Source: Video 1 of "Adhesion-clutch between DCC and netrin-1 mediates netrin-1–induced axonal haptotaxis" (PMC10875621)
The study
The authors culture mouse embryonic hippocampal neurons on surfaces coated with polylysine alone or with polylysine plus netrin-1, and study the mechanics of the growth cone, the motile tip of the axon.

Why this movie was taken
It is part of the traction force measurements. Neurons expressing EGFP (shown in blue) were grown for 2 days on soft polyacrylamide gels (about 270 Pa) with embedded 200-nm fluorescent beads. Force on the gel displaces beads from their original positions; an unstrained reference image was taken after the cells were removed with SDS. Left panel: polylysine (control). Right panel: netrin-1. White lines, where drawn, mark the growth cone boundary. Beads appear yellow, or red and green; the text does not explain these colours, but they probably overlay current and unstrained positions (unsure). Confocal images every 3 s for 147 s; the file may include a few extra still frames. No clock or scale bar was seen in the frames checked.

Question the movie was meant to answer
How do the beads under and around the growth cone behave over time on each coating?

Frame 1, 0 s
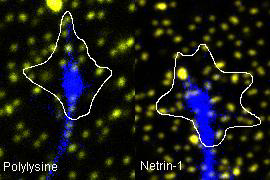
The motile tip of a growing axon, the growth cone, is being tested for how hard it pulls on its footing. Actin assembles at its front edge and flows rearward, driven by polymerisation and myosin II. When receptors couple that flow to the substrate, the "clutch" engages, so part of the flow's force pulls the gel backward and the reaction helps the axon advance. Polylysine holds cells largely by charge. Netrin-1 is also a ligand for DCC, and in other work netrin signalling strengthens actin-adhesion coupling through shootin1 and L1-CAM. The 270 Pa gel is soft enough for small forces to shift its beads.

Both neurons now have attached, spread growth cones. EGFP, which reports cytoplasmic thickness, fills the axon shaft and central domain, but the outlined periphery is almost dark, as expected for a thin actin-rich sheet with filopodia. The netrin-1 cone has several pointed projections and a thick shaft; the polylysine cone is more kite-shaped on a thin axon. With one cell each, that difference may be individual variation.

Most beads show no clear separation of the two bead signals, inside or outside either outline. If these are current and unstrained positions, any strain is below what this view resolves; one frame cannot show whether pulling fluctuates.

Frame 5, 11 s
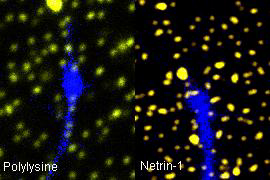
Both growth cones are still at their starting state, so this frame is a baseline and not evidence of 11 seconds of quiet. The outlined opening picture is held for four frames, and the 50 recorded images begin here; at 3 s each they fill the stated 147 s. Nothing can yet be said about whether either cone advances, retracts or changes its grip.

The gel carries no resolvable strain at this point. Beads beneath and beside both EGFP-filled central domains overlap in their two signals as closely as distant beads do. If one signal is the unstrained position, a steady strong pull is excluded as well as a changing one, because a constant force would hold beads apart from their rest positions. Actin may be flowing over weakly engaged clutches, as the clutch model allows, or pulling too weakly to move this gel visibly.

On netrin-1, beads look sharper and slightly more orange, but so do those far from the cell, which points to a change of display and not to traction. The EGFP-filled shaft also looks narrower there, probably for the same reason, so the thick shaft I noted earlier was partly a display effect. With the outlines gone, the thin periphery cannot be followed, and any protrusion there would be missed.

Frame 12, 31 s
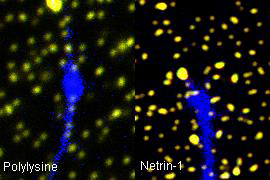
Both growth cones stay anchored, with no net advance over these 20 seconds; any cytoskeletal work is being spent within the cone. On polylysine, the EGFP-filled central domain and its thin leading process hold their positions, and faint side processes come and go near the detection limit, so filopodial turnover is possible but not established. On netrin-1, EGFP appears slightly stronger in the short projection at the tip, perhaps cytoplasm entering a thin process, but the signal fluctuates too much to call this growth.

Some netrin-1 beads now show narrow fringes where the two bead signals separate, beside the shaft at 25 to 28 s and around the large bead at the tip by 31 s. Brief clutch engagement could tug the gel this way. However, beads away from the EGFP-filled region also fringe, so slight drift or focus change may explain it, and a netrin-specific pull is not shown. Polylysine beads show no comparable separation, though their blur could hide small shifts.

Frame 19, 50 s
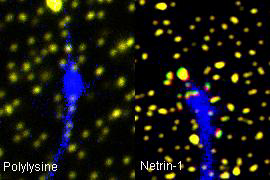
The netrin-1 growth cone is now loading its substrate: the gel at its tip and under its front margin deforms progressively, as expected if more clutches link rearward actin flow to adhesions. The two bead signals begin to part at the tip by about 33 s, are clearly apart by 39 s, and stay apart to 50 s. One signal stays fixed while the other moves, so the moving one is the current position; earlier work with this assay used the same scheme (PMC6080949). The tip and front-margin beads are therefore pulled rearward, while the bead beside the shaft is pulled forward and toward it. This inward, contractile pattern probably reflects actin flow and myosin II.

Two beads lateral to the shaft are also tugged toward the cell, one most strongly around 39 to 42 s and one farther out for a single frame near 47 s. Such short tugs could come from filopodia that grip and let go. Most distant beads stay overlapped, so the drift or focus change I suggested at 31 s cannot explain this sustained, local strain. The cone has not visibly advanced, so traction is building without net movement.

The polylysine beads show no clear separation, suggesting weaker coupling, although their blur limits that comparison.

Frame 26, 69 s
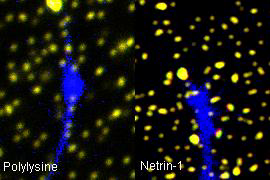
The netrin-1 growth cone now releases its pull at the tip while keeping it beside the shaft, so the build-up seen at 50 s was one phase of a fluctuating load. From about 55 s the two bead signals come back together around the tip and under the front margin, and by 69 s the large bead overlaps almost completely, with only a small offset left in the pair beside it. The gel therefore recoils elastically, probably because clutches let go or local contractile force falls. A recovery spread over 10 s or more suggests that bonds fail a few at a time.

The bead beside the shaft stays displaced throughout, and by 67 to 69 s the outer bead on that side, tugged briefly near 47 s, separates again toward the cell. The cone apparently can load separate adhesions independently; an unseen filopodium could be pulling the outer bead.

The cone has not clearly advanced, and the polylysine beads still show no clearly resolvable strain.

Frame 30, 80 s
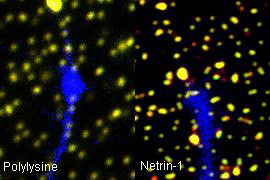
The netrin-1 growth cone is now easing its side pull, so the gain I described at 69 s was brief. The outer bead's two signals realign by about 72 to 75 s, and the offset at the bead beside the shaft shrinks by 75 s but does not vanish. The gel is recoiling as local load falls, probably through clutch detachment or weaker contraction, while some adhesion there still bears force. The tip stays mostly relaxed and the cone has not advanced.

At 80 s, extra spots in one bead signal appear across the whole netrin-1 field as EGFP dims, which suggests a focus change rather than a burst of traction. Because only that signal changes, it is probably the current bead image. It is also the one lying nearer the cell at the displaced side bead, which strengthens the case for inward pulling.

On polylysine, the cone holds its place and its beads show no resolvable strain.

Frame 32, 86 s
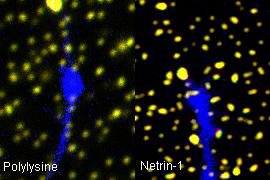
The netrin-1 growth cone is holding a small, localised load while most of the surrounding gel stays relaxed. The bead beside the shaft remains split through 86 s, with the current signal still facing the cell and the offset slightly larger than at 80 s. The side pull is therefore no longer easing, so some clutches there probably stay engaged or rebind as others let go. Tip beads remain almost fully overlapped. One bead lateral to the tip keeps a slight offset that does not point toward the shaft, so not every displacement fits simple inward pulling.

The extra spots across the netrin-1 field persist at 83 s and vanish by 86 s as EGFP brightens again, supporting a transient focus change. The shaft bead's offset outlasts it, which favours real strain.

On polylysine, the cone is beginning to change shape without pulling visibly on its beads. EGFP at the base of the leading process has thinned since the mid-70s, and the central domain is becoming shorter from front to back. Cytoplasm may be draining out of that process into the central domain, though a process lifting out of focus would look similar.

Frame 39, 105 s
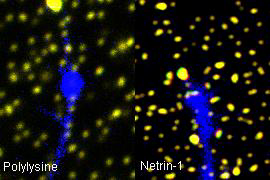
The netrin-1 growth cone is loading the gel at its tip again, after the relaxed spell from about 69 to 86 s. Slight splitting returns at the large tip bead and its neighbour during the 90s, and is clear by 103 to 105 s. The current signal again lies on the side facing the cone, as in the first pull, so the cone probably re-engages clutches to rearward actin flow at the same site. One bead at the front margin is pulled back by 97 to 100 s and recoils by 103 s while the tip keeps loading, so a single site can fail without the whole front letting go. Two loading phases separated by recoil fit a load-and-fail clutch cycle, though two are too few to call it rhythmic. The bead beside the shaft stays split, so that adhesion still bears load. The odd offset lateral to the tip has gone, so it probably was not sustained traction.

On polylysine, a thin side process just behind the central domain, which has flickered at the same place since the 50s, is now clearest at 103 to 105 s. This strengthens the case for filopodial activity there, but nearby beads show no sustained strain. The central domain continues to round up as EGFP in the leading process thins. Neither cone has advanced.

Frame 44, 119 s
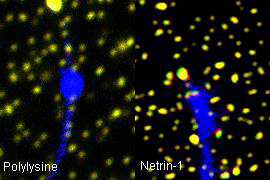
The netrin-1 growth cone is deepening its second pull at the tip, beneath its front margin and beside the shaft. The bead signals at the tip keep separating from 105 s and are farthest apart by 116 to 119 s, slightly beyond the first pull, with the current signal still toward the cone. The front-margin beads, which had recoiled with the tip, are displaced rearward again. The bead beside the shaft also splits more, in the opposite sense along the axon. Tip and side loads rise together, as they did in the first pull, consistent with contraction across the cone, probably myosin II acting through several engaged sites; the separate releases seen earlier then reflect local adhesion failure. Distant beads stay mostly overlapped, and EGFP in the tip projection weakens, so the cone is pulling without advancing.

On polylysine, the cone starts its first clear pull: a bead beneath the leading process begins to split at about 114 to 119 s, its current signal shifting toward the central domain. This follows the thinning of that process by more than half a minute. The side process has largely vanished by 108 s and does not return within this interval; it may have retracted or lifted out of focus. The bead tinted at 105 s keeps its tint to about 114 s, too weakly to establish a tug.

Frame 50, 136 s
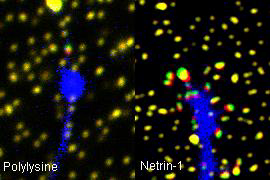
The netrin-1 growth cone is spreading its pull to more of the gel while tightening it at the tip, where displacement is now nearly twice the first pull. The outer bead lateral to the shaft, pulled briefly before, splits progressively from about 122 s and is clearly displaced toward the cell by 136 s. On the opposite side of the shaft, a bead jumps forward from about 125 s, and one under the axon behind the cone also creeps forward. Front beads move backward as rear beads move forward, so several adhesions now pull inward together, as if the whole cone and its neck were shortening; myosin II is the probable motor. EGFP forms a faint side projection toward the outer bead, so a filopodium or thin lamella may carry that force.

EGFP also shifts within the cell: the tip projection fades while the axon behind the cone brightens. Contraction may be moving cytoplasm rearward, although a focus change could contribute.

The polylysine cone pulls harder on its one bead: the split beneath the leading process grows from about 119 s to 133 s, toward the central domain. Its coupling is therefore not absent, but the visible strain is confined to fewer sites. The leading process's EGFP keeps thinning there, and neither cone advances.

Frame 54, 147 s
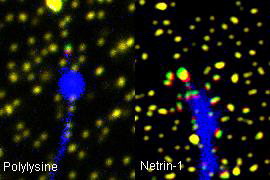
The netrin-1 growth cone loses its outer side grip while keeping its main pull. The outer bead lateral to the shaft recoils by about two-thirds within 6 s of 136 s and is nearly home by 147 s, so part of the spread of load was short-lived. Because the tip and shaft beads stay split, a local attachment probably failed while contraction continued elsewhere. The faint EGFP side projection does not clearly change as this happens, so the grip may have slipped without the process withdrawing. This recoil is somewhat quicker than the earlier release at the tip, perhaps because fewer bonds held this site.

As that site relaxes, a bead beside the front of the EGFP-filled domain becomes clearly displaced rearward. One front-margin bead partly realigns by 144 s, while the beads nearest the tip stay at their largest displacement. Load may be shifting between adhesions, but the timing alone cannot prove transfer. The bead on the opposite side of the shaft and the one under the axon also stay displaced forward, and EGFP in that axon keeps brightening, so the contraction across cone and neck persists.

The polylysine cone keeps its single clear pull on the leading-process bead, beside a central domain that is now nearly round. Neither cone advances, so traction here is sustained overall but renewed site by site.

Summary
A growth cone pulls on its footing when adhesion clutches couple rearward actin flow, driven by polymerisation and myosin II, to the substrate. Here only gel strain and EGFP shape are visible; flow, myosin and clutches are inferred. The first four frames hold one still, so labelled times run up to 11 s late near the start.

The netrin-1 cone shows little strain until about 33 s, then pulls tip and front-margin beads rearward through 50 s. These recoil from 55 to 69 s and stay mostly relaxed until about 86 s, while a bead beside the shaft remains displaced. A second pull starts in the 90s, passes the first by 119 s and reaches about twice its size by the end. It recruits beads on both sides of the shaft and under the axon behind the cone. One outer bead recoils after 136 s, yet strain is widespread at 147 s. This fits clutches engaging and failing site by site. In sensory growth cones, stress peaks are likewise mostly short-lived, and fluctuations were attributed to adhesion turnover under steady contraction (PMC4624864).

The polylysine cone strains little until about 114 s, when one leading-process bead moves toward the central domain and stays displaced. Neither cone advances.

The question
On netrin-1, beads beneath and beside the cone are displaced repeatedly, mostly inward, with partial recoil between two loading phases; near the end 17 of 87 tracked beads are clearly displaced, while most distant beads stay in place. Compare 50, 80, 119 and 147 s. On polylysine, 1 of 64 tracked beads is clearly displaced, seen at 147 s, by about half the largest netrin-1 displacement.

The movie answers partly. It clearly shows fluctuating, local strain on netrin-1 and less on polylysine. Direction is fairly secure: one bead signal stays fixed while the other moves, matching the fixed-original, moving-current scheme of earlier work (PMC6080949). It cannot establish that netrin-1 causes the difference: there is one cell per coating, polylysine beads are blurrier, and no forces are given. The focus change near 80 s must also be excluded.

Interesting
First, both cells redistribute EGFP as they pull. The polylysine leading process thins from the mid-70s as the central domain rounds up, well before its bead moves, so draw-back of cytoplasm may precede the pull instead of resulting from it. On netrin-1, the tip projection fades and the axon behind the cone brightens during the second pull. Focus could contribute; volume imaging with a membrane marker and myosin II inhibition would test it.

Second, netrin-1 tip beads move backward while shaft and axon beads move forward, suggesting a contractile unit spanning the cone and its neck. Sensory growth cones also show inward stress toward the neck on average (PMC4624864). I am moderately confident; traction maps with labelled actin and myosin, before and after blebbistatin, would test it.

Third, strain concentrates near the EGFP-filled domain, while beads near the outlined points on the shaft-bead side mostly stay put. Strong clutches may therefore sit inward of the edge. Confidence is low because the outline is drawn only early; imaging shootin1 or L1-CAM with a membrane label and beads would test it.

